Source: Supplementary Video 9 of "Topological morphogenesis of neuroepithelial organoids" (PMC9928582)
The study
The authors grow mouse embryonic stem cells (E14 line) as free-floating aggregates that become neuroepithelial organoids in four days. They measure the shape and topology of the tissue in 3D, with or without retinoic acid added at day 2.

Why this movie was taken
It shows an untreated organoid (no retinoic acid) from day 2 to day 4. The organoid was labelled with SiR-actin and imaged by light sheet every 30 min (z step 3 µm, 200 µm depth). The frames are not raw fluorescence: they are computed triangle meshes of the segmented apical surfaces, which border fluid-filled lumens. Each separate closed surface is counted as one epithelial lobule. The organoid outer boundary is not drawn. Colour is local Gaussian curvature K, from purple (negative, saddle-like) through white (near zero) to green (positive, dome-like), scale -0.015 to 0.015 µm^-2. Single panel, white background, no length scale bar; the printed clock runs from 3.5 to 49.5 hr.

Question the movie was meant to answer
How do the number, connections and shape of the apical surfaces, and the distribution of Gaussian curvature over them, change with time, if at all?

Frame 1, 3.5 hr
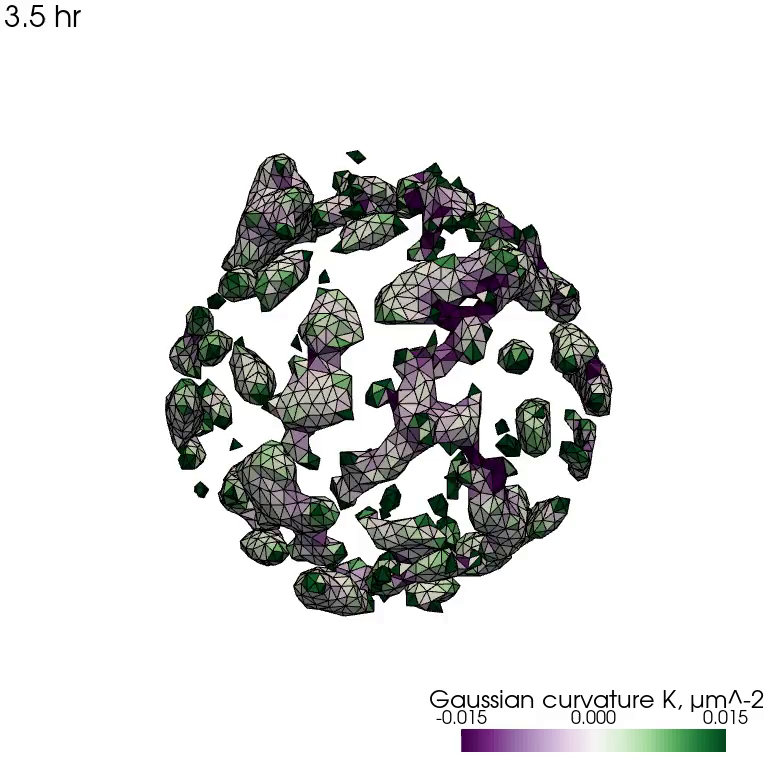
The mouse stem cells in this free-floating aggregate are becoming neuroepithelium, and at this stage they enclose many small lumens rather than one shared cavity. In such epithelia, each cell generally turns an actin-rich apical face toward a lumen, seals to its neighbours with junctions, and helps move ions and water into the space. Apical actomyosin tension, fluid pressure and crowding by dividing cells can then shape the surface. The meshes show only these apical faces; the cell bodies fill the blank space between and around them.

Dozens of separate apical surfaces are present, apparently arranged in a shell, with a crowded rim in projection. Many are compact and dome-like, as expected for small closed lumens. Others are elongated or branched, with bulges joined by saddle-shaped necks, and one seems to surround an opening. Such necks could be recent fusions between lumens, or constrictions about to separate; one frame cannot decide. The smallest, most strongly curved pieces may be nascent lumens, but they are probably only a few 3 µm sampling steps across, so segmentation fragments are also possible.

Without retinoic acid, the movie tests whether these lobules stay separate, merge or divide, and whether their necks and openings persist or smooth out.

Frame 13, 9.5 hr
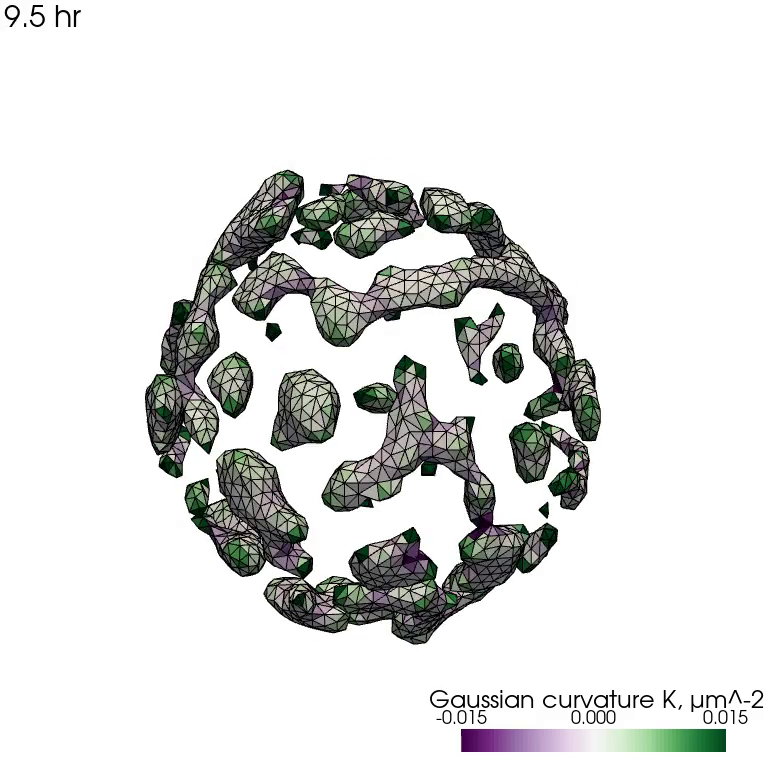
The lumens are rewiring, with both losses and gains of connection, and the net result is fewer, longer and smoother apical surfaces. The neck of the two-bulged lobule was lost within the first hour: its larger half then stayed separate and became rounded, while the smaller half joined a neighbouring elongated lumen. That join began as a sharp saddle, smoothed within an hour, and later took in another neighbour, forming the long tube now crossing the upper organoid. A small lumen beneath this tube was first part of it, around a tiny window at 4.5-5.0 hr, came off by 6.5 hr, relinked at 7.5-8.0 hr and separated again. So the necks noted earlier include both kinds, separations and fusions, and one junction can do both.

The central branched lobule lost its upper link early. Its lower link broke by 4.0 hr, touched only at a point around 4.5-5.5 hr, and returned at 7.0 hr as a thin bridge that still has a saddle neck. This bridge is close to the segmentation limit, so its continuity is uncertain.

Probably, cells between adjoining lumens rearrange their junctions until the apical faces merge, then apical tension smooths the join. Fluid pressure may help but is not required: epiblast lumens fuse through cell motion with negligible pressure (PMC12238380). Strongly saddle-shaped surface fell from about 9% to 2% of the visible area, but strongly dome-like surface only from 16% to 12%, although improved segmentation could contribute.

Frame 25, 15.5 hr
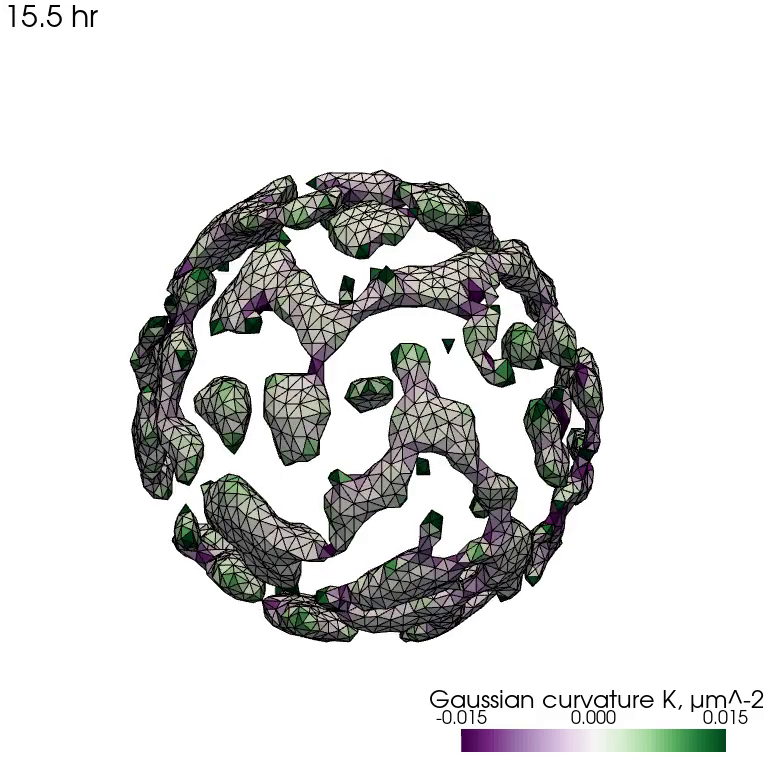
Fusion now dominates: the apical surfaces are linking into a branched network, with fewer isolated lumens. The central lobule's lower bridge, uncertain before, thinned almost to a point at 11.5 hr, then recovered and widened into a smooth limb, so it was probably a real opening between lumens. The small forked lumen rejoined the long upper tube within the first hour and largely remained its side branch, while separate lumens along the lower edge merged.

In the last hour, two more joins appeared. The upper tube met the rounded lobule, apparently the half that had separated earlier, and the central lobule's lower-left arm met the large neighbouring lumen. Both necks are thin and strongly saddle-shaped, as expected for a new fusion, but they need to persist: the arm touched the rounded lobule only at 15.0 hr, and a link from the large neighbour to the lumen at the organoid's left edge also came and went.

The established limbs have near-zero curvature, supporting rapid smoothing after fusion, probably by apical tension. Strongly dome-like surface has fallen to about 7% of the visible area while strong saddle has risen to about 5%, as expected when closed lumens become joined by necks. Several compact lumens stayed separate. One lay against the central lobule's upper arm until about 11.5 hr without any saddle, then stood apart, so overlap or contact alone is not fusion.

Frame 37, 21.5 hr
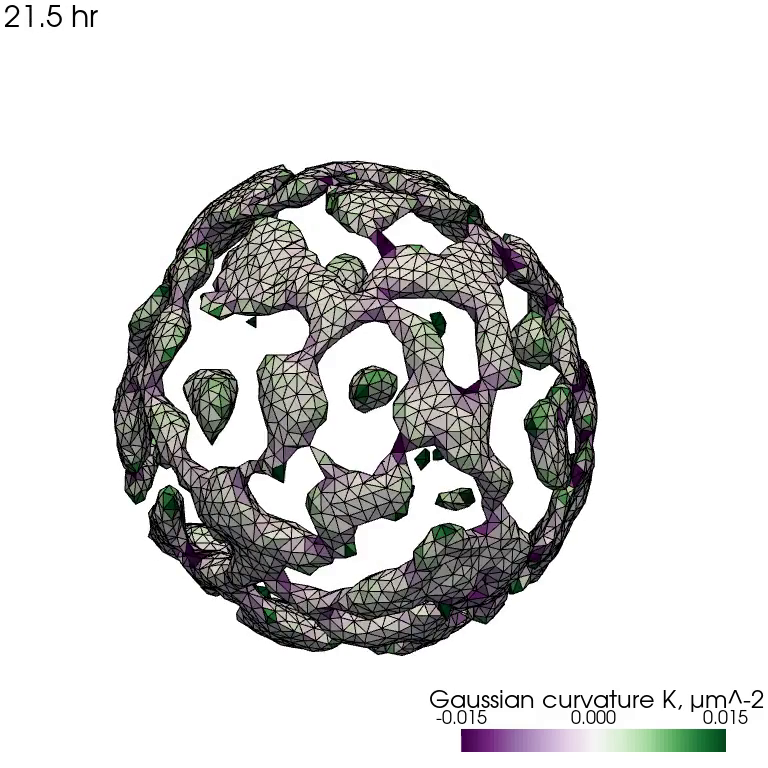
The lumens no longer only merge with neighbours: the main network now joins back onto itself, closing loops around windows of tissue. The upper tube's side branch reached the central lobule after about 2 hr, and the lobule's upper arm met the tube at about 3 hr, wavered, then joined. Both limbs now enclose a column of cells, although the side branch still ends in a sharp saddle and the arm's join has only just broadened. The tube also linked to the lumen above it from about 18.5 hr through a thin, unsteady neck. Such loops add handles to a surface, requiring net negative curvature, while dome-like curvature remains strongest in isolated lumens and blunt tips.

The neck between tube and rounded lobule persisted and widened, confirming fusion, and the large lower-left lumen now holds its link to the left-edge lumen. In the last half hour the rounded lobule also reached that large lower-left lumen. Not every limb is stable: the central lobule's lower-left arm thinned to a sharp saddle, and its contact with the rounded lobule, seen at 18.5 hr, opened and remains uncertain.

A fragment above the tube grew into a rounded bud, so it was probably a nascent lumen. Two compact lumens remain isolated, perhaps because the cells between them and the network have not yet joined their apical faces.

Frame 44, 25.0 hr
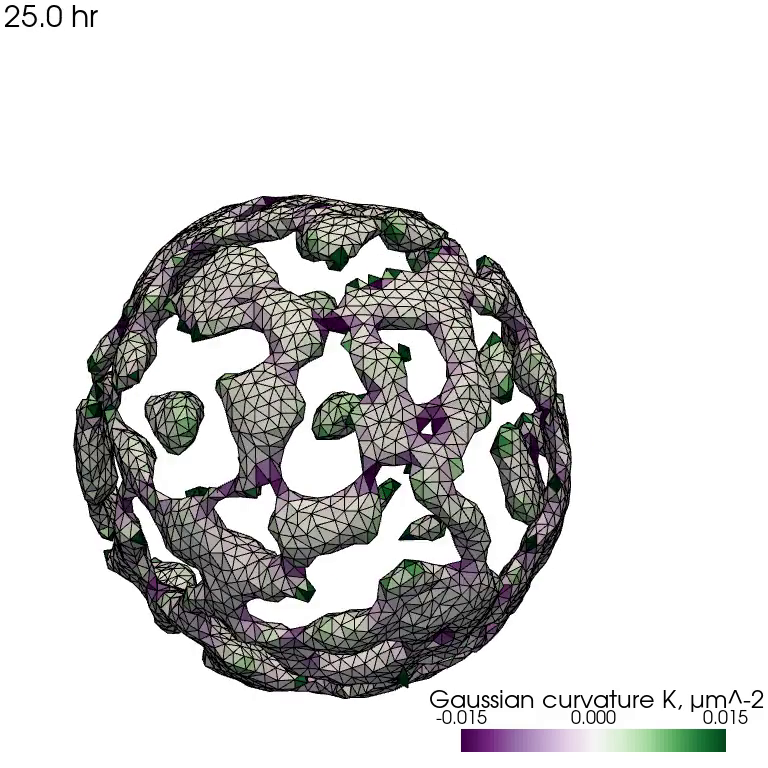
The apical network is still closing loops, but its junctions are being remade rather than only widening. The rounded lobule's uncertain contact with the lower-left arm opened and closed, then held from about 23.5 hr, though its neck remains narrow and strongly saddle-shaped. With the rounded lobule's other link, to the large lower-left lumen, also holding, the three now surround a window. The arm's own neck to the central lobule apparently broke at 23.5 hr and re-formed within half an hour, so cells there probably still pull the lumen to near closure.

The waist of the tube, where its two halves and the central lobule's upper arm meet, had just broadened but has thinned again to a sharp saddle, and the link to the lumen above was lost early. By contrast, the central lobule's lower limb smoothed toward zero curvature. A tiny window where the side branch joins the lobule flickers, so it may be a thin tissue column or a segmentation gap.

The compact lumen inside the central loop moved against the lobule again, but it keeps its domed edge and shows no clear neck, so this may be overlap in projection. The other compact lumen stays isolated.

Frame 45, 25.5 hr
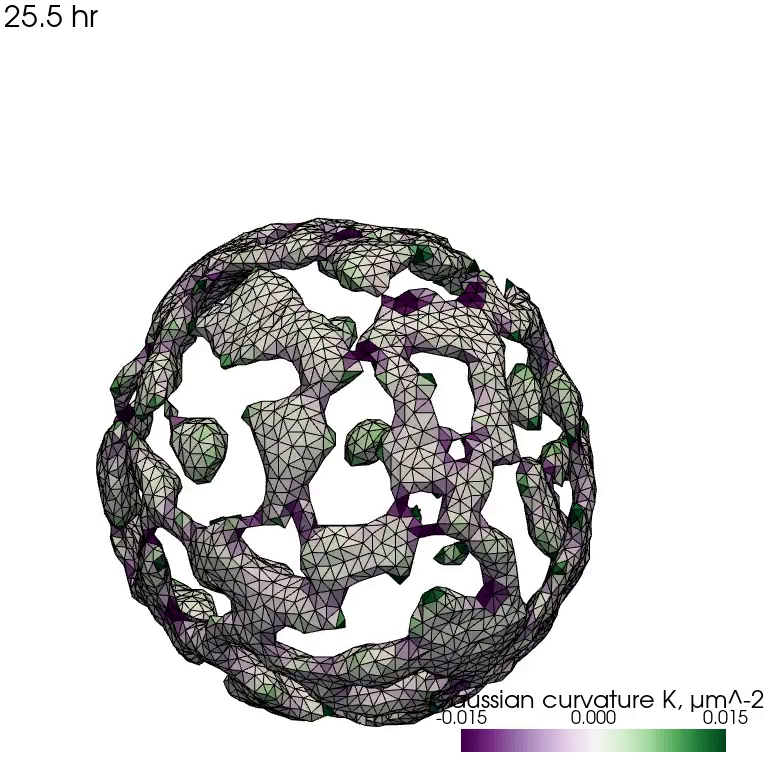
The network may be closing another loop. The central lobule's lower-left arm, which ended in a pointed tip beside the lower limb at 25.0 hr, now reaches that limb through a thin, strongly saddle-shaped bridge, enclosing another small window of tissue. A neighbouring lumen tip probably came close enough for intervening cells to join their apical faces, but one time point cannot establish a lasting fusion, especially as the whole organoid shifted between these stacks, which can distort thin links.

Older joins look different from one another. The arm's contact with the large lower-left lumen is broad and has lost any sharp saddle, while its neck to the central lobule stays tight. The window beside the side branch looks larger, but the shift in view makes this weak evidence for a real tissue column.

The compact lumen against the central lobule remains dome-like with no clear neck, so its fusion is unproven. A slender projection from the left-edge network now approaches the other compact lumen, but contact is uncertain.

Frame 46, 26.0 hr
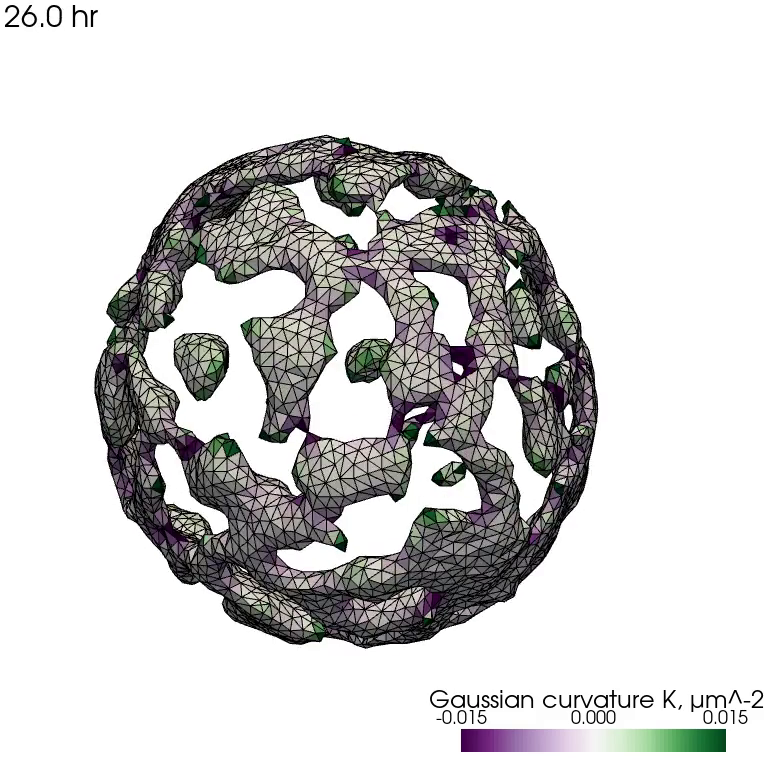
Several thin connections look different again within half an hour, with some apparently lost and others widened. The rounded lobule has lost its link to the large lower-left lumen, leaving two blunt, dome-like ends facing each other and opening that loop. Its remaining contact with the lower-left arm has thinned almost to a point. The arm's new bridge to the lower limb also did not last in place: dome-tipped stumps now face each other, while a saddle-shaped strand nearer the arm's neck encloses a smaller window. Cells there may be exchanging junctions, but the organoid also moved sharply back between these two stacks, so links this thin could be distorted or flicker in segmentation; one frame cannot show that a loop has truly opened.

Elsewhere, the tube's waist widened and smoothed after its earlier thinning, and the lower limb lost its sharp saddle where it meets the lower-right lumen. These necks have probably relaxed after opening.

The side-branch window has shrunk again. The slender projection toward the isolated compact lumen is gone, without a lasting join.

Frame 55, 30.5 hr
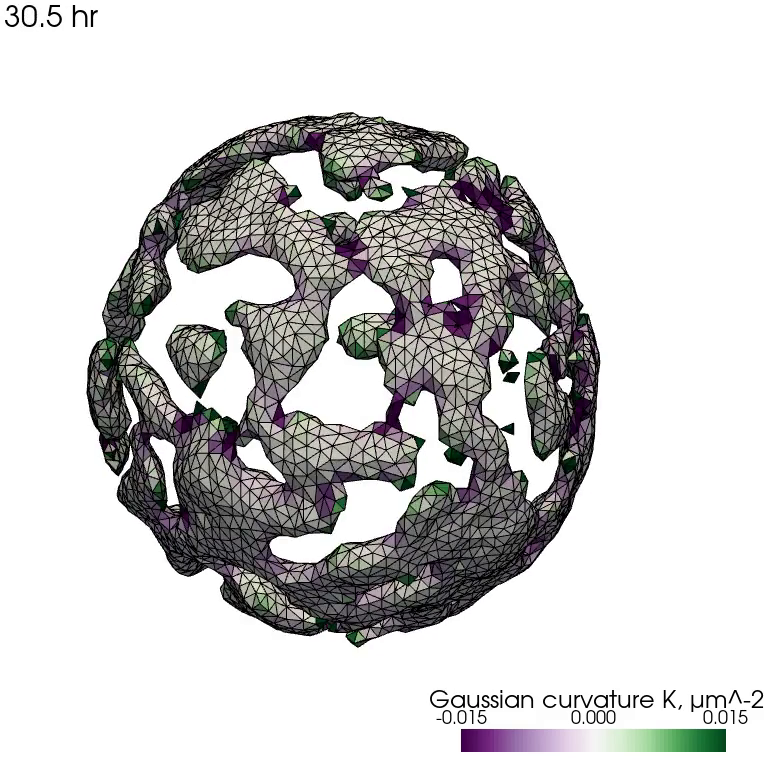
The network is consolidating established limbs while many new links fail. The rounded lobule's contact with the lower-left arm, almost a point at 26.0 hr, has become a stable limb with a smoother neck, so near-closure did not mean separation. Its other link, to the large lower-left lumen, returned at 26.5 hr, opened again, then held from about 28.5 hr, restoring the loop between them. The limbs around the upper tissue column between the tube, side branch and central lobule have broadened, and its window has shrunk without closing, probably because the lumens are expanding or their surrounding cells are rearranging.

Elsewhere, tentative connections came and went. The isolated compact lumen touched the rounded lobule through a thin neck at 28.0-29.0 hr, then separated. The tube linked to the lumen above it for about 1.5 hr before that saddle broke, leaving a small fragment between them. The arm's extra connection to the lower limb is gone; only its thin, saddle-shaped neck to the central lobule remains. Such necks probably survive only where the cells complete and widen a shared apical opening, though segmentation flicker may contribute.

The compact lumen against the central lobule still keeps its domed edge, so fusion remains unproven.

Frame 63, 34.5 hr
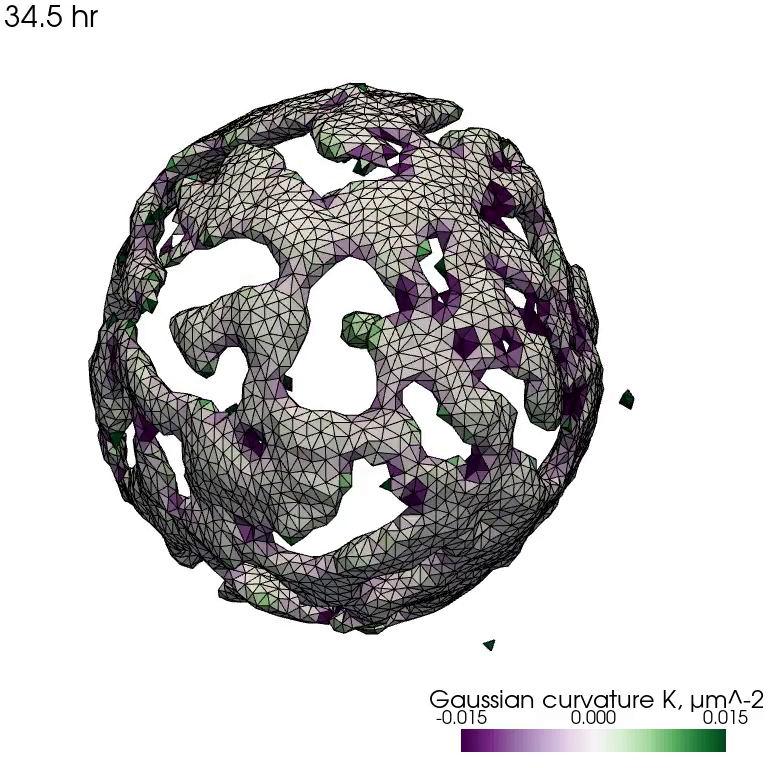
The network is absorbing its remaining separate lumens, and more of the joins now last. The isolated compact lumen, whose earlier contacts failed, joined the rounded lobule by about 31.0-31.5 hr and became its smooth, hooked side arm; the hook's tip touched the lower-left network at 33.0 hr, without lasting. The elongated lumen to the right of the central lobule was also taken in, and the lumen above the tube has kept a link since about 32.0 hr, although small windows and strong saddles there suggest several incomplete contacts.

The central lobule's tight neck to the lower-left arm widened within about 1.5 hr. The tube's waist stayed saddle-shaped through 34.0 hr and looks broad now, perhaps as apical tension relaxes the neck, though a single time point cannot show that this will hold. The arm's contact with the lower-right lumen, which came and went from 31.0 hr, is present again and encloses another loop.

Loops can also fill in: the window between the arm and the large lower-left lumen has shrunk to a dark saddle pit, probably as cells left that tissue column. The compact lumen against the central lobule still keeps its dome.

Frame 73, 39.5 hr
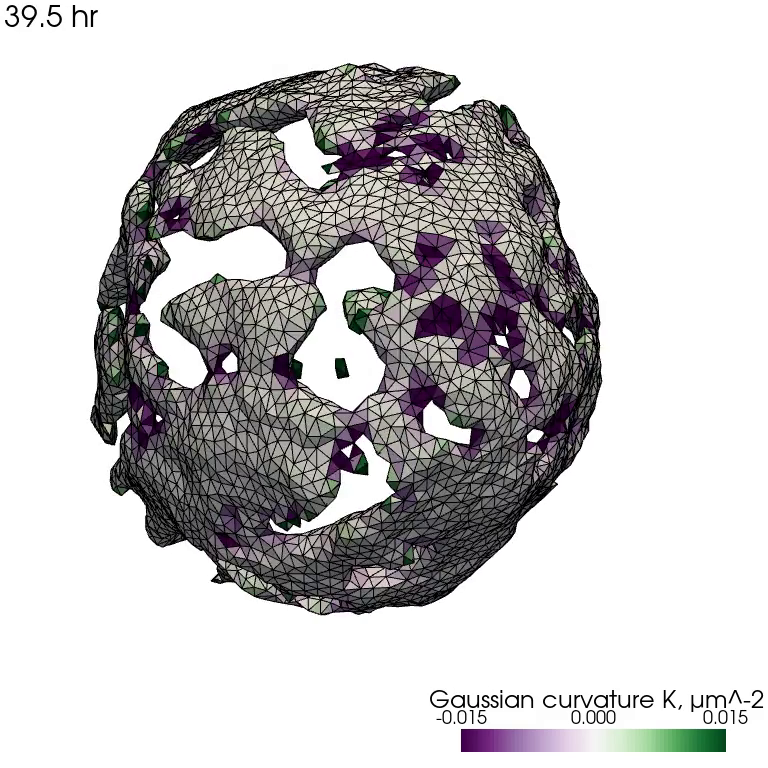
The network is now mainly filling its windows, turning linked limbs into a broad, perforated shell. The saddle pit between the lower-left arm and the large lower-left lumen has smoothed away, and most windows toward the left edge have closed or shrunk. Cells in those tissue columns have probably withdrawn as the lumens on either side merged, which would remove handles from the surface. On the upper right of the central lobule, one window narrowed, briefly reopened as a slit, then left a strong saddle patch, so a thin column may remain.

Fusion also continues: by about 38.5 hr the hooked side arm of the rounded lobule met the large lower-left lumen, and that join broadened around a small window. Necks remain reversible, though. The tube nearly split around 36.0 hr but recovered within an hour, whereas the arm's neck to the central lobule, widened earlier, has thinned again to a sharp saddle since about 38.0 hr.

The compact lumen against the central lobule still keeps its dome.

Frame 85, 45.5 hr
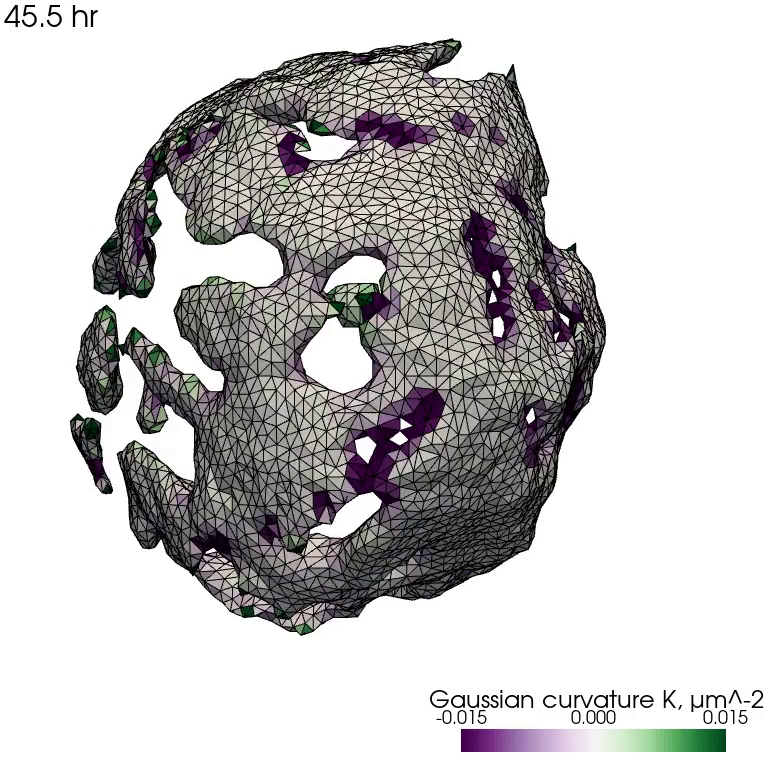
The network is sealing into a smooth shell over most of the organoid, yet coming apart at its left edge. The small window between the hooked side arm and the large lower-left lumen filled and smoothed by about 42.0 hr, completing that fusion, while windows below and to the right of the central lobule shrank into seams of strong negative curvature with a few perforations. One reopened as a slit around 43.5 hr, so withdrawal of cells from these columns is probably intermittent.

In the central window, facing margins touched at 40.0 hr, parted, and met again at 41.0 hr, forming a lasting bridge by 41.5 hr that split it in two. Its upper half has since lost more than half its area. The long-isolated dome now spans this strip, with a saddle at one side, suggesting it has finally joined, though overlap remains possible.

From about 42.5 hr, left-edge limbs broke and the gaps widened, leaving dome-tipped lobules and blunt stumps. Cells there may be closing necks between lumens, but the companion actin recording of this organoid is dimmest and least sharp on this side, so segmentation failing at the margin is a serious alternative. It is therefore unclear whether fusion has reversed there.

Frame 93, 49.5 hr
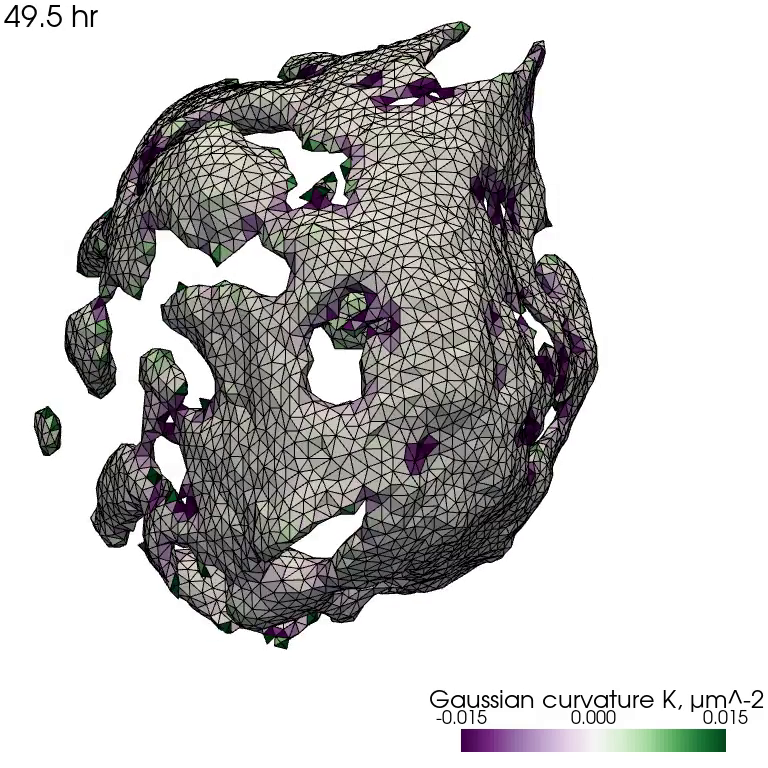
The organoid ends the movie with most of its lumens fused into one perforated apical shell. The two saddle seams below and to the right of the central lobule largely smoothed by about 48.0 hr, so cells probably finished leaving most of those columns, though a small negative patch remains below. The central window's upper half shrank steadily and closed by about 49.0 hr. The old dome now sits in a ring of negative curvature, strengthening the case that it joined.

The left edge, which I described as coming apart, has partly relinked: the stump below its broken limb met the lower lobule by 46.0 hr and held around a window, and the gap beside the upper limb zipped shut by about 47.5 hr. A lobule and a fragment appear separate or barely attached.

Closure is not universal. The upper window widened and a slit opened at the right margin, so cells there may be remodelling, or segmentation failing. Overall, local, reversible fusions turned dozens of domed lumens into a mostly flat surface, with saddles concentrated at remaining junctions.

